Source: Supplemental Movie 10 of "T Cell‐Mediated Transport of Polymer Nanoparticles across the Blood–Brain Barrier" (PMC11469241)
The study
The authors couple 200 nm PEGylated polystyrene nanoparticles to the surface of activated mouse CD4+ effector/memory T cells and test how these cells behave at the blood–brain barrier.

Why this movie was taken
It belongs to the live imaging of T cells on a TNF-α-stimulated monolayer of primary mouse brain microvascular endothelial cells in a flow chamber. Grey is transmitted light (differential interference contrast, according to the paper), showing T cells and endothelium; green is BODIPY fluorescence of the nanoparticles. Single panel. The white arrow at top right gives the flow direction. Yellow arrows appear in the last frame; their meaning is not given. In these assays flow is low (0.2 dyne/cm²) for a 5 min accumulation period, then raised to 1.5 dyne/cm². Six frames per minute; the clock (min:sec) runs from 00:00 to 30:00. Scale bar 30 µm. The file has no descriptive caption, so which supporting figure it matches is unsure.

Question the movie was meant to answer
How do a T cell and its nanoparticles behave on the endothelial monolayer under flow over the recording?

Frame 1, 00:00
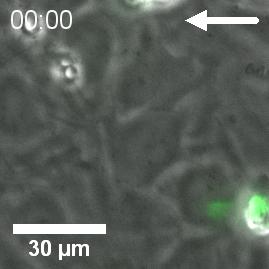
The brain endothelium here is an inflamed blood–brain barrier in miniature: flat endothelial cells form a continuous sheet, their thin margins and broad bodies faintly outlined in transmitted light. In this kind of endothelium, TNF-α raises ICAM-1, VCAM-1 and selectins. Activated CD4+ T cells are captured from flow, arrest through LFA-1 and α4β1 integrins, then polarise and crawl, often against the flow, before crossing at or near a junction or detaching. The experiment asks whether a T cell carrying 200 nm particles can still do this, and whether its cargo stays attached, since the cell must remodel its surface and squeeze through a narrow gap.

At the start, one T cell at the upstream edge is compact and strongly refractile, as expected of a cell still above the monolayer, and BODIPY shows a heavy particle load over much of its visible part. A second labelled cell is only partly in view at the flank. A diffuse BODIPY patch lies about 10 µm downstream of the first cell, with no obvious cell body; it could be shed particles, particles on a flattened or underlying cell, or a cell that moved between the two exposures. The small refractile bodies without BODIPY are probably unloaded or dying cells. One frame cannot establish firm adhesion or crawling.

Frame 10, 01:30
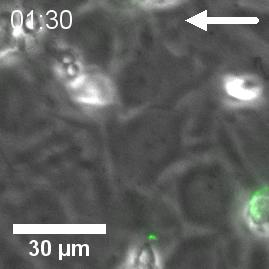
The T cell supply is now passing over the inflamed endothelium, and most cells fail to stop. Bright, often blurred cells appear in one 10 s sample and are gone in the next, so their contacts, if any, are too brief to hold them. The heavily loaded upstream cell stays in place throughout, with BODIPY patches still on it. That fits arrest, probably through activated LFA-1 and α4β1 binding ICAM-1 and VCAM-1. It stays rounded, with no clear spreading or crawling yet.

A second cell has settled at the near flank by 01:20 and remains there at 01:30, beside a compact BODIPY spot, probably a small particle cluster on its edge. Its load looks far smaller than that of the first cell. The traffic fits the low-flow accumulation phase.

The diffuse patch noted at 00:00 was gone by 00:20, which argues against a flattened or underlying cell; it was probably a passing loaded cell or drifting particles.

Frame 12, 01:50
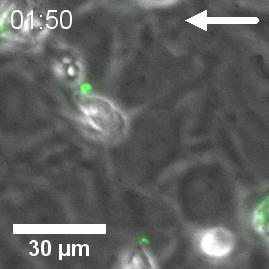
At least one T cell has gone from capture to spreading and crawling. The rounded cell touching the small refractile body at 01:30 was probably just landing. By 01:40 a flat, elongated cell lies there with a compact BODIPY cluster behind it. It may be the same cell, but no BODIPY was detectable at that spot at 01:30, so either its particles were out of focus then or a second, loaded cell replaced it. By 01:50 its front has advanced a few micrometres across the flow and slightly upstream, while the cluster has followed by about 5 µm. Drag cannot explain upstream movement, so the cell is probably pushing actin forward at the front and pulling in its rear by myosin contraction. The cluster's trailing position suggests that particles sit at the uropod, though no tail is resolved.

The heavily loaded cell also shifts 2–3 µm upstream and sideways, so it is no longer stationary and may be starting to crawl. The flank cell moves slightly downstream with its cluster, supporting attachment. Another unlabelled round cell appears at 01:50; its arrest is untested.

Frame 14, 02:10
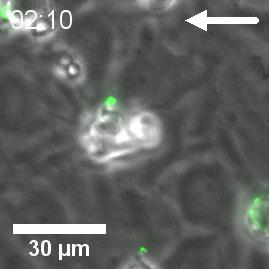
The crawling T cell swings its rear around, and its nanoparticle cluster follows. By 02:00 the cell has shortened while the cluster has moved about 7 µm upstream, though the body has barely shifted. By 02:10 the cluster has followed about 4 µm across the flow, still at the cell's trailing edge. This fits a uropod pulled in and pivoting by myosin contraction as the front turns, with the particles still attached.

The refractile, roughly 10 µm lobe on its upstream side at 02:10 is probably an unlabelled cell just captured from flow against the crawler; sudden rounding or blebbing of the crawler is less likely, because the whole mass is now about 26 µm wide.

The flank cell's cluster moves steadily about 3 µm across the flow behind its cell, which suggests crawling. The heavily loaded cell shifts about 2 µm downstream with particles still spread over its surface, so its earlier upstream shift was not sustained crawling. The round cell seen at 01:50 had left by 02:00, so it did not arrest.

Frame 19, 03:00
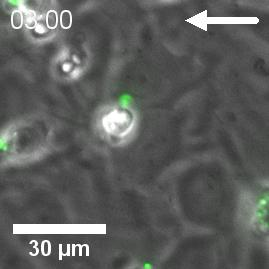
The labelled crawler has pulled in its spread margin and rounded up, without losing its particles. It was flat and about 15 µm across at 02:20, narrowed by 02:40, and is compact and strongly refractile by 03:00. Adhesive contact has probably shrunk as cortical myosin tension outpaced actin protrusion, through either a pause before repolarising or weakening adhesion. Crossing is unlikely, since cells slipping under the endothelium lose refractility. The cluster wavers but ends about 5 µm upstream, still on the cell edge, so drag has not stripped it off.

The upstream lobe seen at 02:10 was gone by 02:20, so it was a passing cell in brief contact, not a stable capture.

Near the downstream edge, another loaded T cell has spread by 02:40. By 03:00 its front has extended about 5 µm upstream, with BODIPY at the opposite end, again suggesting particles at the rear of a polarised cell. The flank cell's cluster continues about 5 µm across the flow, while the heavily loaded cell shifts back and forth without sustained crawling.

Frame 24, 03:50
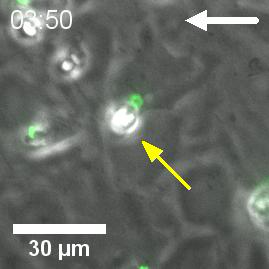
The downstream T cell is now the active migrator, crawling against the flow with its nanoparticles at the rear. Its BODIPY cluster moves about 9 µm upstream and fastest in the last 20 s, while the front also advances, so this is more than tail retraction. From 03:40 the oval body loses its clear outline, leaving a small bright remnant beside the cluster and a bright band along one side. That could be strong flattening and elongation, or the start of diapedesis, with the body slipping under an endothelial margin and the loaded rear still outside. Whether the body reappears above the monolayer should decide.

The central cell, marked by the authors from 03:20, stays rounded, refractile and above the endothelium. It shifts about 2–3 µm upstream with its cluster, so it keeps some adhesion. Another cell passes against it at 03:10 without dislodging either.

The heavily loaded cell ends more refractile, its BODIPY hazier and its body slightly downstream, perhaps rolled or lifted.

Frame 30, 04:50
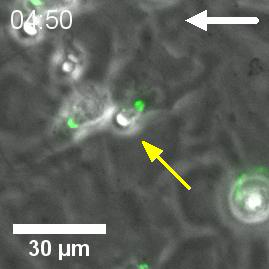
The central T cell is probably starting to cross the endothelium, front first. From about 04:00–04:10 a small, low-contrast dark lobe with a pale rim appears on the upstream side of its nanoparticle cluster, where only endothelium lay before. It grows through the minute while the bright body shrinks to a small refractile core by 04:50. In this type of assay, T cells that look bright in phase contrast lie above the endothelium and dark ones crawl beneath it (PMC3560242), so the lobe is probably an actin-driven protrusion pushed under the sheet; a thin lamella on top is the alternative. The cluster sits between lobe and core, so the particles lie beside the probable gap.

The downstream T cell keeps migrating fast against the flow: its cluster travels about 13 µm upstream, still at the rear of the advancing body. That body is visible again, broad, granular and dim, so strong flattening explains part of its earlier fading. The bright band travels with it, so it is a cell edge or an endothelial margin deformed by its passage, not a fixed junction. Its front abuts the central cell by 04:40, after the dark lobe had appeared, so contact did not start the change.

The heavily loaded cell stays round and slips about 6 µm downstream, far too slowly for free flow, suggesting weak but persistent adhesion.

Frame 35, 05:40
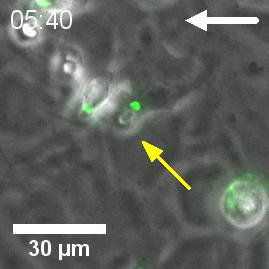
The central T cell is feeding its body through the endothelium. Its bright core persists until 05:00, dims at 05:10 and is reduced to a dim ring about 5 µm wide by 05:20–05:30. Over the same time the dark lobe on the other side of the cluster grows until its front lies about 10 µm upstream of the particles. One part shrinking above as another grows, without the cell being carried off, fits cytoplasm passing through a narrow gap; complete flattening above the sheet is now a weaker alternative. The cluster stays compact between the two parts and moves only about 1 µm, so the particles appear held beside the gap; their side of the barrier is unresolved.

The downstream cell changes from crawling to contracting. Its broad body narrows to roughly 8 µm and its cluster is drawn about 7 µm upstream and across the flow. A pale lobe appears at 05:20 past the bright band, probably this cell's front or an endothelial margin lifted between the two cells. Streaks toward the small refractile body suggest tension in membrane or endothelium.

The heavily loaded cell slips only 2–3 µm downstream, still adherent. The near-flank cell's cluster, lately just at the edge of view, is gone by 05:40, so that cell's fate is unknown. A further loaded cell at the far flank moves 2–3 µm upstream.

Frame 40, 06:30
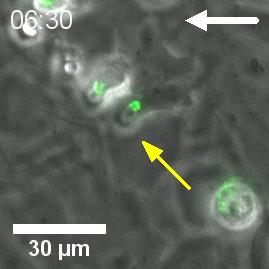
The central T cell's leading edge probably advances quickly beneath the endothelium. A small, pale-rimmed dark spot appears ahead of its dark body at 06:00–06:10, and the two join by 06:30, so the front lies roughly 18 µm upstream of the cluster, about 7–8 µm farther than at 05:40. This fits a protrusion probing under an endothelial margin and then filling with cytoplasm. On the other side of the cluster, the dim ring fades further as the last of the cell is drawn in. The particles hold position between the two parts, so the body moves past them while they stay near the probable crossing site.

The downstream T cell ends its contraction and spreads again, pulling its nanoparticles in behind it. Until 06:10 the body stays a narrow oval and its cluster creeps slowly. By 06:20–06:30 it is a broad, dim, granular sheet about 12 µm across, and most of the cluster's roughly 8 µm displacement, mainly across the flow, falls late in the interval. This fits actin widening the front before the uropod is hauled in, though spreading beneath the endothelium is not excluded. The cluster looks looser at 06:30, through rearrangement or defocus.

The heavily loaded cell remains round and slips about 2 µm downstream, still carrying its particles.

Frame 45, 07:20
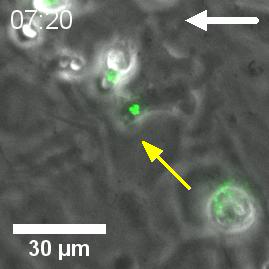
The central T cell has probably completed its crossing. The dim ring is replaced by a small dark patch from 06:40, so no refractile part remains above the sheet, and by 06:50 one dark, low-contrast body stretches about 25 µm from this patch to its front. The front gains only 1–2 µm but swells into a rounded lobe with a pale rim, probably endothelium lifted over it as cytoplasm flows forward. The cluster stays compact and shifts only 1–2 µm, lying a few micrometres ahead of the cell's rear end, not at its very tip. A very flat cell above the sheet is still not excluded.

The downstream T cell contracts again, drawing in its spread body as its rear advances. Its cluster moves about 5–6 µm upstream and across the flow, while the broad, dim sheet narrows from 06:50. At 07:20 a strongly refractile mass appears just ahead of the particles. This fits cortical myosin tension bunching up a flat cell, and suggests that this part lies above the endothelium, although another cell touching it remains possible. A small knob trails the cluster throughout, probably the uropod tip, so the particles seem to sit at its base.

The heavily loaded cell stays round and adherent, slipping less than 2 µm.

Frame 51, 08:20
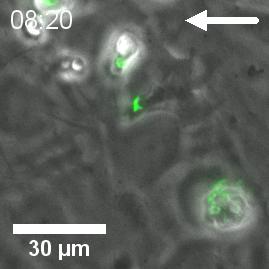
The central T cell, probably beneath the endothelium now, shifts its bulk forward. Its rounded front lobe broadens, while the part linking it to the nanoparticle cluster thins to a dark, ragged strand lined by a pale curved endothelial margin. The dark patch behind the cluster shrinks toward it by about 08:00, leaving the particles at the cell's trailing end. This fits contraction behind a spread front moving cytoplasm under the sheet, though extreme flattening above it is not excluded. The front gains only 1–2 µm. The cluster shifts about 2 µm, and from 08:00 it changes from a round spot into a crescent, as if the membrane carrying it were being pulled by the departing body. It stays in one piece.

The downstream T cell goes through another crawling cycle. It elongates and loses refractility from 07:40 to 08:00, then bunches into a bright, compact body by 08:20. Its cluster moves about 5 µm, mostly across the flow and mainly after 07:50, consistent with myosin drawing the rear forward after extension. The repeated return of refractility argues for a cell above the barrier.

The heavily loaded cell slips about 2 µm downstream, still adherent and carrying its particles.

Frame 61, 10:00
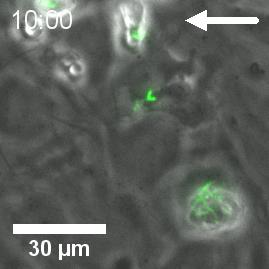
The central T cell gathers its body well ahead of its nanoparticles, and its cargo splits. The cell, probably beneath the endothelium, fills out into a broad, ragged dark mass upstream, joined to the particles by a dark strand, while its front gains only about 2 µm; no bright compact body returns. The cluster stretches from 08:40 to 09:10, then separates by 09:30. The brighter part, about four fifths of the BODIPY signal, ends about 5 µm from its 08:20 position, toward the cell, while a dim, hazy fifth stays near the old site. The rear probably pulled forward while some particle-bearing membrane stayed caught, perhaps at the crossing site. Total BODIPY here stays nearly constant, so no large share has been washed off. The dim part could be shed or still tethered.

The downstream T cell crawls toward the edge of view, its cluster moving steadily about 10–11 µm across the flow and upstream. A pale strand trailing behind suggests a retraction fibre or tugged endothelium. The heavily loaded cell slips 3–4 µm downstream, still round and adherent.

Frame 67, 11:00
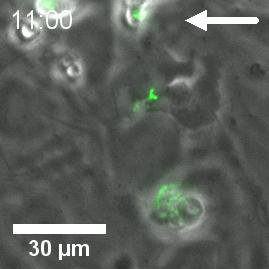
The heavily loaded T cell is losing its grip. It travels about 11–12 µm downstream in one minute, faster than before, and gains a little speed toward the end. Its particle-rich patch keeps facing the same way while a clear, round bleb or vacuole stays at the upstream side, so the cell is sliding rather than rolling. Drag is probably outpacing bond renewal, although slow crawling with the flow would look similar. Its particle coat stays attached.

The central cell spreads while its rear stalls. Its dark, low-contrast body broadens and gains a clearer ragged margin a few micrometres farther upstream, which supports movement beneath the endothelium without proving it. Both BODIPY fragments barely move, so the rear has stopped advancing and the dim fragment is still left behind.

The downstream crawler nears the edge of view, its cluster following about 7 µm across the flow, fastest between 10:20 and 10:30, consistent with rear retraction.

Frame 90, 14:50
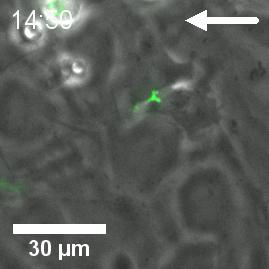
The heavily loaded T cell is losing its hold on the endothelium, but it is held back by a particle-bearing tail. It speeds up to over 30 µm/min downstream between 12:20 and 13:00, about three times its earlier pace, then slows as the tail lengthens, and leaves view after 13:30. The tail appears by 12:20 and is over 10 µm long by 13:30. It is probably a uropod or membrane tether drawn out where adhesion persists. Its tip trails downstream at about 10 µm/min, so it slips rather than staying anchored. BODIPY follows body and tail, so most cargo stays attached; active crawling with the flow remains possible. The endothelium shows no obvious gap behind it.

The central cell keeps its rear fixed: both particle fragments move under 1 µm, though the brighter one becomes three-pronged. A faint strand between them favours tethering over shedding. Its dark front reshapes and loses contrast without sustained advance, as expected of a thin cell probing, probably beneath the sheet.

The other crawler moves out of view across the flow and upstream.

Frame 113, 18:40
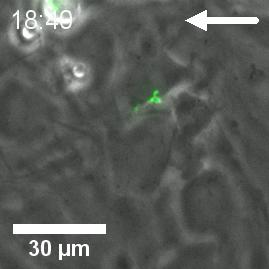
The central T cell keeps its particle-bearing rear parked while its thin body reshapes and reaches across the flow, probably beneath the endothelium. Both BODIPY fragments move by less than 1 µm in almost four minutes, and the brighter one tightens only slightly. The dark, granular body ahead of them stays fairly steady until about 16:40. It then gains a sharper, pale-rimmed margin, and by 18:00 low-contrast ragged extensions reach toward the ring-shaped endothelial cell across the flow.

Over the same period, a thin dark line sharpens along the edge of the neighbouring endothelial cell, and a pale wedge opens at its far end. The T cell is probably prying along an endothelial border, lifting or tensing it. Endothelial retraction could look similar, and a very flat T cell above the sheet is not excluded. The still-fixed particles suggest that the rear is anchored, perhaps at the crossing site.

The heavily loaded cell's tail leaves view by 15:30, so whether it detached is unknown. The loaded cell at the far flank stays in place with its particles.

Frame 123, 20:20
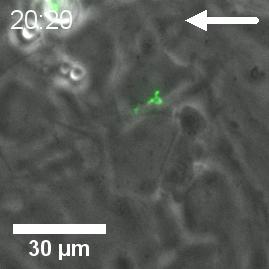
The central T cell now commits to moving across the flow, probably beneath the endothelium: its front pushes along the endothelial border while its body gathers behind. Dark finger-like projections press into the pale wedge from 19:10 to 19:50. By 20:20 a broad, granular front has filled much of it, roughly 5 µm beyond its earlier limit. This fits actin-driven protrusion prying a path beside the neighbouring endothelial cell, whose edge stays sharply lined; endothelial retraction alone would explain the advancing fingers less well.

Behind the front, the dark body narrows from about 11 µm to a smooth, round mass 7–8 µm wide, probably the nucleus and rear cytoplasm squeezed together by myosin contraction. It stays phase-dark, unlike the refractile contractions of the downstream crawler, which supports a position under the sheet.

Both particle fragments remain fixed, so the gap to the dark body widens by several micrometres. The cargo is therefore either on a long, thin tail or already left behind; no tether is resolved.

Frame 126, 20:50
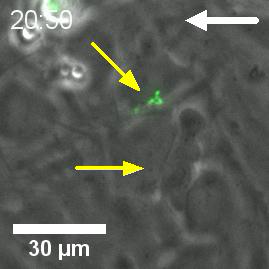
The central T cell is starting to feed its rear body into the path its front opened, probably under the endothelium. At 20:20 the round, phase-dark mass stood out clearly from the granular front. By 20:50 its front-facing side opens into a continuous dark column joining the two, so a cell just over 30 µm long now lies along the endothelial border. The far end of the mass moves less than 1 µm, so this is early transfer rather than full translocation. Contraction behind a spread front probably pushes the nucleus and cytoplasm through a narrow neck. The front meanwhile gains about 3 µm in 30 s along the ring-shaped endothelial cell, and the column's upstream margin becomes wavy, as if pushing against the endothelium. The line on the opposite margin softens, though slight defocus could add to this.

Both particle fragments stay fixed with no visible tether, so either a long tail or abandonment remains possible. The authors' arrows now point to the particles and toward the elongated body separately, which fits a gap between them without proving detachment.

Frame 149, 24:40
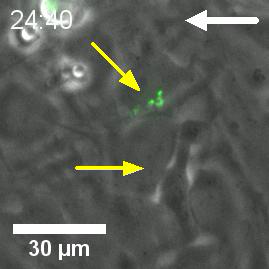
The central T cell is squeezing its rear body through a narrow passage along the endothelial border, probably beneath the sheet, and leaving its particles farther behind. Its front fills much of the pale wedge by about 22:40, pushing 6–7 µm beyond its 20:50 limit, and gains about 3 µm more by 24:40. The round, phase-dark rear mass follows by only 3–4 µm over the whole interval, and the cell becomes a dark hourglass about 40 µm long with a waist near 4 µm wide. Pale rims sharpen first on the upstream side, then on the opposite side by 24:00, probably endothelial margins lifted or compressed by the cell. The lag suggests that the bulky rear, perhaps the nucleus, limits speed while actin extends the front and myosin pushes from behind. Endothelial retraction could widen the path but would not easily explain the moving mass.

Both particle fragments stay within about 1 µm of their positions with no visible tether, so abandonment now looks more likely than a lengthening tail. The small refractile body shifts internally but gains no ground; the loaded cell at the far flank stays adherent.

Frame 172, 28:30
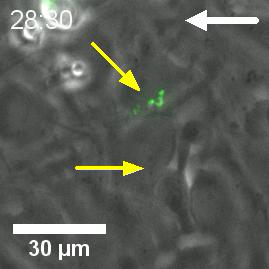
The central T cell stops advancing and remodels its front half within the endothelial border, with its rear still held on the far side of a tight neck. Its tip stays within about 1 µm until 28:00, then starts to withdraw, losing 2–3 µm by 28:30. Between 24:40 and 27:10 the downstream pale rim grows into a continuous band as the dark body draws away from it, probably because contraction of the cell puts the endothelial margin under tension. By 27:50 a rounded lobe swells into that band, and by 28:30 it has replaced most of the band, leaving only a faint curved outline. The front half may be widening as its tip loses hold, or cytoplasm may be squeezing forward from the rear; the rear mass moves less than 1 µm and the neck stays only 3–4 µm wide, so little has been transferred. Relaxation of the endothelial margin could also erase the rim.

No part regains refractility, which still favours a position beneath the sheet. The particle fragments change shape slightly but stay put, with no detectable BODIPY in the dark body, which strengthens the case for abandonment; an unseen tether is not excluded.

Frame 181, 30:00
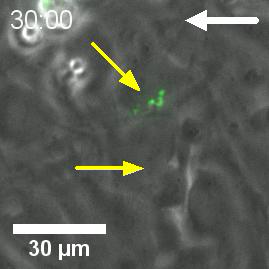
The central T cell pulls back its front instead of completing the transfer through the neck, still probably beneath the endothelium. Its dark tip along the endothelial border withdraws by about 10 µm since 28:30, roughly 7 µm/min, and a pale area takes over the vacated path. The upstream pale rim also lengthens into a thin, continuous line. This fits actin protrusion collapsing or losing adhesion while the endothelial margins close in or tighten behind it; endothelial recoil squeezing the front back is the alternative. The round, dark rear mass slides back by only about 1 µm and the neck loses contrast, so there is no sign that cytoplasm or nucleus was passed forward.

The particle fragments stay put and compact. Nearly all BODIPY seen on this cell when crossing began is still at this site, and none is detectable in the body, so the cell carried its cargo to the probable crossing site and then moved on without it. An unseen tether and the side on which the particles lie remain unresolved. The loaded cell at the far flank stays adherent.

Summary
The TNF-α-inflamed brain endothelium captures T cells from flow, probably through integrins binding ICAM-1 and VCAM-1, and cells that hold can polarise and crawl. Most passing cells failed to stop, and none was seen passing after 03:10. The central T cell spread and crawled by 01:50, its BODIPY-labelled cluster trailing at what is probably the uropod, then rounded up by 03:00. From about 04:00 a dark lobe grew upstream of the cluster while the bright body shrank; by 05:30 only a dim ring remained, and by 06:50 the whole cell was a dark body about 25 µm long. In this type of assay such cells lie beneath the endothelium (PMC3560242), so it probably crossed within about three minutes, with its particles held beside the gap. Its body then moved ahead, and the cluster stretched and split by 09:30: about a fifth stayed at the old site, while the brighter part moved about 5 µm and parked from about 10:00. The body travelled on along an endothelial border, became a 40 µm necked hourglass by 24:40, and withdrew its front by over 10 µm after 28:00. Meanwhile a downstream cell crawled in extension–contraction cycles with its particles behind, and a heavily loaded round cell slid downstream and left view after 13:30.

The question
Partly answered. A particle-carrying T cell can resist flow, polarise and crawl with its cargo at the rear (01:40–03:50 for the central and downstream cells). The central cell then probably crosses (04:00–06:50), and its body separates from its particles: the cluster splits by 09:30, the gap widens by 20:20, and particles and body are far apart at 24:40–30:00. The summed BODIPY at the parking site stays nearly constant from 04:00 to 30:00 and none is detectable in the body, so essentially the whole visible load came as far as the crossing site and was left there. The movie cannot show which side of the barrier the particles lie on, exclude a thin tether, or prove that the particles caused the separation. One cell also gives no frequency.

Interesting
1. The cargo parks near the probable crossing site while the body moves on. The uropod may be trapped there, as neutrophil uropods are at the vessel wall during extravasation (PMC10431918), or the cell may shed membrane. In the study's Supplemental Movie 11, another T cell goes dark and moves off while its particles stay in place with a small dark remnant, which favours shed membrane. Parking is clear; the cause is a guess. Label T cell membrane and endothelial junctions, and image in z with particles: membrane around the particles but cut off from the cell would indicate shedding, a continuous strand a tether.

2. The dark body narrows to a 3–4 µm neck along an endothelial border, its bulky rear lagging (20:20–28:30), and then the front retreats with the rear still behind the neck. The nucleus may limit passage beneath the sheet. Moderately sure of the shape, unsure of the nucleus. Use a DNA dye, and alter lamin A/C or inhibit myosin II.

3. The most heavily loaded cell stays round and slides with the flow, drawing out a particle-bearing tail (12:20–13:30), while sparsely loaded cells crawl. CD4+ T cells migrate upstream on ICAM-1 but downstream on VCAM-1 alone (PMC6527389), so heavy loading might mask LFA-1, but one cell cannot separate this from poor activation or health. Compare shear resistance and crawling across measured particle loads, with a viability dye and active-LFA-1 staining.

